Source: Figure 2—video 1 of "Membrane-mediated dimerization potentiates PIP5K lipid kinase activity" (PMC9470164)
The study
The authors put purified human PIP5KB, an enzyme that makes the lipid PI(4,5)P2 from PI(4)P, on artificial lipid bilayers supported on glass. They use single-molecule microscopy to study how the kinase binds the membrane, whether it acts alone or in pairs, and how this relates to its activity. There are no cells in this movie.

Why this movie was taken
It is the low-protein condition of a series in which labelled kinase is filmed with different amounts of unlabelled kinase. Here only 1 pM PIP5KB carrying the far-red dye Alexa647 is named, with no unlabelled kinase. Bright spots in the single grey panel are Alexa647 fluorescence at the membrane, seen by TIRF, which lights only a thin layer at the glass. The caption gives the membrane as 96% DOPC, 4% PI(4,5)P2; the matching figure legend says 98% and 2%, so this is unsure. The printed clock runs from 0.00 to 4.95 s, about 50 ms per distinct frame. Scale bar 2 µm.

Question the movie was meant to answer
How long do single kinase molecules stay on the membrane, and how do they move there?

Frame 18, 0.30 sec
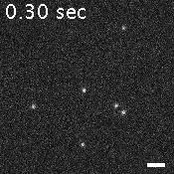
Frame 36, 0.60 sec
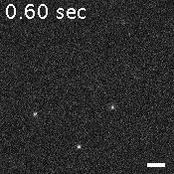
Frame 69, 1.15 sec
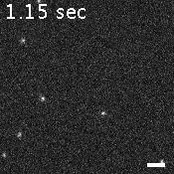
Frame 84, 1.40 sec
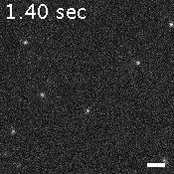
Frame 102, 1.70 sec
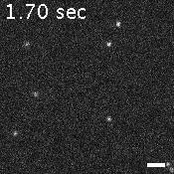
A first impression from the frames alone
One membrane patch seems to receive more than its share of kinase landings. Seen: reading positions off the sheets, roughly a dozen separate PIP5KB appearances fall in this patch, near 0.30, 0.70 (may be a returning molecule), 0.80, 1.35, 1.55, 1.60, 1.65-1.70, 1.80, 2.05, 2.75, 3.90, 4.40, 4.55 (at the border) and 4.70 s. I count about 60 appearances in the whole field, so even landing would put about four here. The excess recurs through the movie. Known: kinase landing depends on anionic lipid, and supported bilayers can be uneven. Inference: the patch may hold more accessible PI(4,5)P2 or a bilayer irregularity that raises capture. Visits there range from about 0.1 s to over 1 s, so a faster on-rate fits better than uniformly tighter binding. The patch was chosen after looking and counts are by eye, so chance or uneven illumination remain possible. The notes treat landing as spatially random and do not test this.

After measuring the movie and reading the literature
Landing cluster is weak and probably chance
In one five-second movie, 12 of 49 kinase landings fell in a patch where area predicts about 4, but in simulations of even landing a patch that full turns up somewhere by chance in roughly 3 to 27% of maps, so it is not good evidence for a special piece of membrane.

The deciding test, filming the same membrane for longer, cannot be run from these files. What can be tested is whether one region received more PIP5KB landings than even landing would give.

The reader's count survives. The movie has 100 distinct 50 ms frames and molecules far above noise. After removing molecules present at the start and those entering at the border, 12 of 49 landings fall in the named patch, where area predicts 4.1. Other tracking rules give 11-13 of 46-58.

The biological reading does not follow. The patch was picked because it looked full, so the fair comparison is the fullest window in random maps, which already holds about ten landings. In one consistent rerun, p is 0.03-0.08 when a window of the reader's size may move, and 0.08-0.27 when size may vary over six or ten choices. Individual earlier runs reached 0.02 and 0.044, so the result sits at the border. Nearest-neighbour, pair and grid tests show no clustering. A window chosen in the first half predicted the second (5 of 23, p = 0.037); the reverse failed (2 of 27, p = 0.67).

Nothing measured marks the patch as different membrane. Dwell and steps match the rest of the field. The paper's dwell times lengthen strongly with PI(4,5)P2, so a lipid-rich patch should hold molecules longer; my test would catch a doubling 74% of the time, but a 1.5-fold rise only 36%. In a comparable bilayer this lipid was uniform and diffused at about 5 um2/s; I infer that a free patch would spread out within about a second. A fixed bilayer irregularity is harder to exclude. Spots in the patch are somewhat brighter, but the detection margin is wide. Quick returns account for at most two events.

In three other movies the scan found no patch below 0.05, though one reached 0.063, another holds only 22 landings, and a third is uneven on a coarse grid (p = 0.014, uncorrected). None is known to show the same spot.

The test is weak: a true threefold patch would be missed 58% of the time. A modest patch is neither shown nor excluded.

The paper's text and figures that I read do not map landings or test randomness. The nearest later paper measures a whole-field landing rate.

Verdict: the count is right; chance is the likeliest cause (about 70%), and the lipid-patch explanation has no direct support.

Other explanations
1) PI(4,5)P2-rich patch (about 6%). For: kinase binding rises with this lipid. Against: dwell in the patch is not longer; my dwell test would catch a doubling 74% of the time but a 1.5-fold rise only 36%, while the paper's dwell curves lengthen strongly from 1 to 4% PI(4,5)P2. PI(4,5)P2 in another glass-supported bilayer was uniform with D about 5 um2/s; inference: a free patch this wide should even out within about a second. No lipid sensor, so untested directly. 2) Bilayer irregularity, defect or residual casein raising capture (about 10%). For: methods block defects with casein, and say long casein exposure or oxidised lipid slows the kinase. Against: steps in the patch are not slower; no static structure seen in the mean image by eye. This kind of patch is the least tested. 3) Uneven illumination or detection (about 6%). For: patch spots are brighter (2346 vs 2027 units) and background is at the high end of the field. Against: median spots reach 17-19 sigma against a cut of 7, and the middle-right sector, with similar background and brightness, has 7 landings vs 5.9 expected. Same pixel coordinates in 3 other movies: 3 vs 1.8, 5 vs 5.1, 5 vs 3.0 expected: not clear, counts small, and scale and field differ. 4) Repeat counting by blinking, rebinding or broken tracks (alone about 5%; minor contributor). Two patch starts (0.65, 4.40 s) follow a nearby loss within 0.3 s and 15 px; 5 such starts field-wide, 3.7 expected (p = 0.30). Removing all 5 leaves 11 of 44, 3.7 expected, scan p 0.056 (one size) and 0.07 (eight sizes), so they do not explain the excess.

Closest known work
Nearest: PMC11405805 (passages opened), same kinase on 4% PI(4,5)P2 bilayers, landing rate measured over the field; no landing map in the passages read. PMC7048775 (passages opened): PTEN on PI(4,5)P2 glass bilayers; lipid uniform, D about 5 um2/s, no autonomous clusters; discusses that uneven lipid could concentrate PTEN. PMC8147626 (passages opened): FBP17 adsorbs preferentially on submicron PI-derived domains; same idea of uneven capture, but mica, PI, AFM, other protein. PMC4671060 (passages opened): C2 domains detach and rebind after long jumps, a known way to count one molecule twice. PMC2691403 (abstract opening only): spatial scan statistics. Left as new: nothing shown; only an untested, borderline excess.

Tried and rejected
Fixed camera or illumination hot spot: not clear in 3 other movies, counts small. Changed binding in the patch: dwell and steps same, dwell power 74% for a doubling, 36% for 1.5-fold. Rebinding or blinking: no significant excess at five settings. Short-range clustering: null. Scan repeated over five tracking rules and four window families. Positive control by simulation: 42%, 75%, 96% detection at 3, 4, 6 times enrichment. Went against a purely random reading: first-half window predicts second half, p = 0.037; one eight-size scan at 0.044; a fixed-size scan at 0.02; 3 x 3 unevenness in the mNG-PIP5KB movie, p = 0.014, uncorrected and unexplained, not seen in the main movie (p = 0.66).

